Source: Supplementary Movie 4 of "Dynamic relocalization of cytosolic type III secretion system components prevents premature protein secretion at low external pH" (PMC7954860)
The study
The authors use live fluorescence microscopy, single-particle tracking and secretion assays to ask how external pH affects the type III secretion system (injectisome) of gut bacteria, mainly Yersinia enterocolitica. The injectisome is a needle-like machine that delivers proteins into host cells.

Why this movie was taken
It follows one cytosolic injectisome component, SctQ, fused to EGFP and expressed at native level, in live bacteria attached to a cover slip in a flow cell under secreting conditions. From earlier work, SctQ can be bound at the injectisome, seen as spots at the bacterial membrane, or free in the cytosol. Buffer is switched from pH 7 to pH 4; a printed label gives the pH, and full exchange takes about 39 s. Left: transmitted light (grey; called DIC in the movie legend, phase contrast in the related figure) overlaid with EGFP (yellow). Right: EGFP alone in a red-hot colour scale, apparently one enlarged bacterium. One frame every 10 s for 10 min; clock in min:s. Scale bar 2 µm.

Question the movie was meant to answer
Does the distribution of EGFP-SctQ in the bacteria change after the external pH is switched, and if so, how and over what time?

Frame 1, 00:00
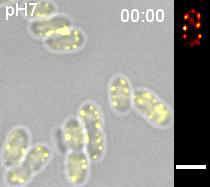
These Yersinia carry injectisomes, each with membrane rings spanning both membranes and a needle projecting outward. On the cytosolic side, earlier work places SctQ in pod-like assemblies with SctK and SctL, linked to the ATPase SctN beneath the export gate. These cytosolic components help select and deliver cargo, and SctQ is known to exchange between the machine and a free pool, so the EGFP label reports how much SctQ is docked. The experiment asks whether strong external acid, such as a gut pathogen meets in the stomach, disturbs that docking. Protons pass readily through outer-membrane porins, so the periplasm should acidify first, while the cytosol is better buffered; any SctQ response might therefore reflect a signal relayed across the inner membrane.

At pH 7, much of the EGFP-SctQ is docked. In the enlarged bacterium, about six or seven distinct foci line the envelope, with only weak signal in the interior, and the neighbouring bacteria also carry peripheral foci. Focus brightness varies, probably because some spots hold several clustered injectisomes or sit at different focal depths. The faint interior signal fits a free cytosolic pool, though out-of-focus injectisomes could contribute. Spots show that the cytosolic complex is assembled, not that secretion is under way.

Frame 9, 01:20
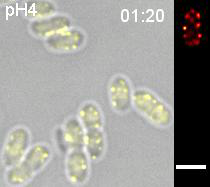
The injectisomes appear to be starting to lose docked SctQ, but only once the acid has largely replaced the pH 7 buffer. The foci of the enlarged bacterium hold fairly steady through the exchange and are still distinct at 00:50. At 01:00 one flank focus has clearly weakened, and by 01:10 to 01:20 most have dimmed, with that first one almost faded while its neighbour stays bright. The remaining foci keep their places along the envelope, so the anchored machines probably stay put while SctQ leaves them. Several other bacteria also show weaker spots against a more even interior signal.

Release from the pods would shift the exchange between docked and free SctQ toward the cytosol, where the same molecules spread thinly. The interior has not clearly brightened, however, so release is not yet proven. Acid quenching of EGFP, if the cytosol acidifies, could contribute; steady bleaching alone fits poorly with this delayed, uneven loss, and the steady cell outlines make a field-wide focus shift unlikely.

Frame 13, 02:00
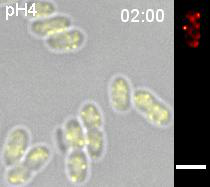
The injectisomes go on losing docked SctQ, one by one rather than all at once. In the enlarged bacterium, a focus low on one flank stays distinct until 01:40 and has merged into a weak, smeared signal by 01:50. The brightest focus on the opposite flank holds its place but is dimmer, and one near the pole also persists. Because these machines share one cytosol, the uneven loss probably reflects how much SctQ each spot held, or chance in how each pod comes apart.

More signal now lies in the bacterial interior, as patches between the former spots, and a nearby single bacterium has changed from spotted to nearly even. This strengthens the case for release into the cytosol over quenching alone, which should not add interior signal, though focus drift and display scaling still limit the comparison. Other bacteria keep bright foci, so dissociation is incomplete. The patchiness may be noise, since freely diffusing SctQ should even out within seconds.

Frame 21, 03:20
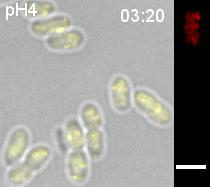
The injectisomes of the enlarged bacterium have now lost most of their visible docked SctQ. Its last bright flank focus stays strong until 02:30, drops at 02:40 to 02:50 and is barely visible at 03:00 to 03:10, while the signal near the pole fluctuates and leaves only a faint patch. SctQ signal now fills the cell interior more evenly, and the displayed interior signal is almost twice what it was before the switch. Quenching or bleaching should dim docked and free SctQ alike, so foci fading while the interior brightens favours release; outlines that stay equally sharp argue against a general focus shift.

Most neighbours have also become diffuse, though some spots lasted to 03:10 and a few bright patches remain. This takes minutes, far slower than diffusion, so the slow step is probably loosening of the pods. One candidate relay is SctD, a membrane-ring protein that has a periplasmic domain and contacts SctK on the cytosolic side; another Yersinia study reports that SctD partly leaves the machine at low external pH (PMC12603124). The frames cannot show whether the rings and needles remain.

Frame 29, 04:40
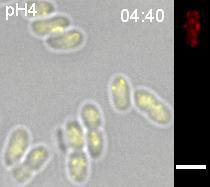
The injectisomes have settled into a largely undocked state, and the acid no longer drives a clear further change. SctQ stays spread through the cytosol of most bacteria, and the cells keep their outlines and internal signal, which argues against lysis or wholesale degradation of SctQ.

Docking is not zero, however. In the enlarged bacterium, a weak spot sits exactly where its last bright flank focus was, clearest at 03:40 and detectable in nearly every frame through 04:40, and the site of a former focus on the opposite flank brightens at 04:40. A nearby single bacterium likewise shows spots at the places of its old pole and flank foci, for example at 03:40, 04:00 and 04:40. Signal that keeps returning to old focus sites is hard to explain as noise. Some machines therefore probably stay anchored and retain or rebind a few SctQ molecules, but these weak spots do not amount to reassembly.

Without a stable SctQ pod, a machine probably cannot receive cargo, which would keep effectors from being wasted in acid. This movie does not measure secretion.

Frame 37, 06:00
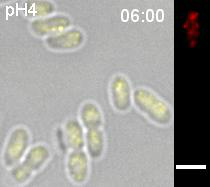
The injectisomes remain largely undocked about five minutes after the loss of foci became apparent, so acid is holding the system in a new state rather than causing a brief disturbance. Most bacteria still show SctQ spread through the cytosol, with patches that shift from frame to frame and no return of the stable peripheral pattern seen at pH 7.

A little docking probably persists. In the enlarged bacterium, a spot at a former focus site is strong at 04:50 but gone by 05:00, with only a brief streak along that flank at 05:10. On the opposite flank, the weak spot at the place of the last bright pH 7 focus is visible in almost every frame from 05:00 through 06:00. That steadiness fits an anchored machine keeping or rebinding a few SctQ molecules far better than noise. In the upper group, bright signal also persists where two bacteria touch, and it lies along the flank of one of them, so the response differs between sites.

The retained cytosolic SctQ could probably supply reassembly if the pH rose, but this interval at constant acid does not test that.

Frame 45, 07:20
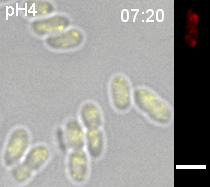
The injectisomes stay largely undocked at constant pH 4, with no sign that the bacteria adapt and rebuild their SctQ pods. SctQ remains spread through most cells in shifting patches. In the enlarged bacterium, the weak spot at the last focus site is visible through 06:20 and again at 06:40, then is absent from 07:00 to 07:20, so this machine probably loses its last detectable SctQ about four minutes after its bright focus faded. The brighter patches near the poles vary too much to show new docking.

In E. coli, cytosolic pH largely recovers within about a minute of milder acid shifts (tested to about pH 5.5; PMC2851621), while the periplasm follows the outside pH (PMC4694651). If Yersinia behaves similarly at pH 4, this lasting undocking fits a periplasmic trigger better than a brief cytosolic one, although neither pH is measured here.

The bright signal where two upper bacteria touch persists along the flank of one of them. Shielding from acid is unlikely over minutes, because protons diffuse quickly; a resistant cluster or an SctQ aggregate is more plausible.

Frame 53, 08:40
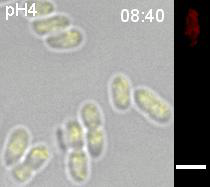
The injectisomes remain undocked at constant pH 4, and SctQ stays mostly cytosolic, with no stable return to the envelope. The enlarged bacterium breaks into patches at 07:50 but is more even again by 08:30 to 08:40, so those patches were not rebuilt pods.

Brief or residual binding remains possible. In the nearby single bacterium, a spot shows at the place of an old flank focus at 07:50 and 08:10, and another appears near the pole at 08:30, but both are gone by 08:40. An anchored machine that binds a few SctQ molecules weakly would look like this, though at such low signal noise could too.

The bright signal where the two upper bacteria touch lasts through 08:30 and is much weaker at 08:40. One weak frame is too brief to show that this resistant site is losing its SctQ, and the cell outlines stay sharp, so a field-wide focus shift does not explain it.

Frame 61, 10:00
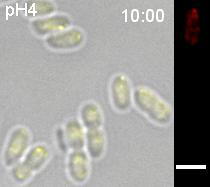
The injectisomes end the movie still largely undocked, almost seven minutes after most foci had gone, so sustained acid holds SctQ off the machines. SctQ remains mostly cytosolic, and the cells keep their outlines. In the enlarged bacterium, signal gathers near one pole at 10:00, but its patches change from frame to frame and do not restore the pH 7 foci. The spot at the pole of the nearby single bacterium at 10:00 is likewise too brief to show reassembly.

A few sites do differ. The signal where the two upper bacteria touch partly returns at 08:50, fluctuates, and is bright at 09:10 to 09:20 and at 09:40 to 10:00, so a resistant cluster or aggregate remains plausible there. A bacterium in the lower group also keeps a bright patch in most frames near the pole that carried foci at pH 7.

Release thus took about two minutes and then lasted; whether it reverses would need a return to neutral pH.

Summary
Yersinia injectisomes are anchored in the envelope, and earlier work places SctQ in pods beneath them that exchange with a free cytosolic pool. At pH 7 (00:00), docked EGFP-SctQ forms about six or seven foci around the enlarged bacterium and similar foci in its neighbours. The foci hold through most of the buffer exchange, then weaken from about 01:00. They fade one by one: at 02:00 a bright flank focus and one near the pole remain, and by 03:00 the flank focus is barely visible. SctQ signal then fills the cell interior and stays mostly cytosolic to 10:00, apart from a few persistent sites and weak spots at old focus positions.

Acid probably enters the periplasm through porins and loosens the pods from outside the inner membrane, perhaps through SctD, which another study reports partly leaves the machine at low external pH (PMC12603124). Other anchored parts may remain, though they are unlabelled here. Losing the pods would probably stop cargo loading and spare effectors in the stomach, but secretion was not measured.

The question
Yes. After the switch to pH 4, EGFP-SctQ changes from mainly envelope foci to a mainly cytosolic distribution. The change shows from about 01:00 to 01:20, is partial at 02:00, nearly complete by 03:20 and sustained through 04:40, 07:20 and 10:00.

The movie answers the redistribution and its rough timing clearly, but the mechanism only partly. The displayed interior signal of the enlarged bacterium almost doubles by about 03:00 while the foci fade, which favours release over quenching or bleaching alone. The cells also dim overall, so the released fraction cannot be measured. With no constant pH 7 control or return to neutral pH, the movie alone does not prove that acid is the cause or test reversibility. In the study's companion movie of a switch from pH 4 to pH 7, peripheral SctQ foci appear within about two minutes, which supports a reversible effect of pH. Overall fluorescence also rises there, so part of the dimming in acid may be quenching.

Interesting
First, injectisomes in one cell lose SctQ at different times, up to about two minutes apart. Among six flank foci of the enlarged bacterium, the dimmest faded first and the brightest last. Brighter spots may hold several machines, or pods may come apart by chance. I am fairly confident of the staggering, less of its cause. Initial brightness could be compared with loss time across many foci, with super-resolution counting machines per spot.

Second, signal persists where two upper bacteria touch, shrinking from a long band at 00:00 to a small, fluctuating spot or short band along the flank of one of them by 10:00. It could be a resistant injectisome cluster or an SctQ aggregate. The persistence is likely real; its identity is uncertain. Co-labelling SctD and photobleaching the spot would help separate these.

Third, a weak spot stays at the exact place of the last bright flank focus in the enlarged bacterium, in nearly every frame from 03:20 to 06:40, and then disappears. An anchored machine may retain or rebind a few SctQ molecules for minutes. I am fairly confident that the site is real, because it matches the old focus and recurs so steadily; whether SctQ stays or rebinds is open. Single-molecule tracking at pH 4 with a labelled membrane ring would test it.

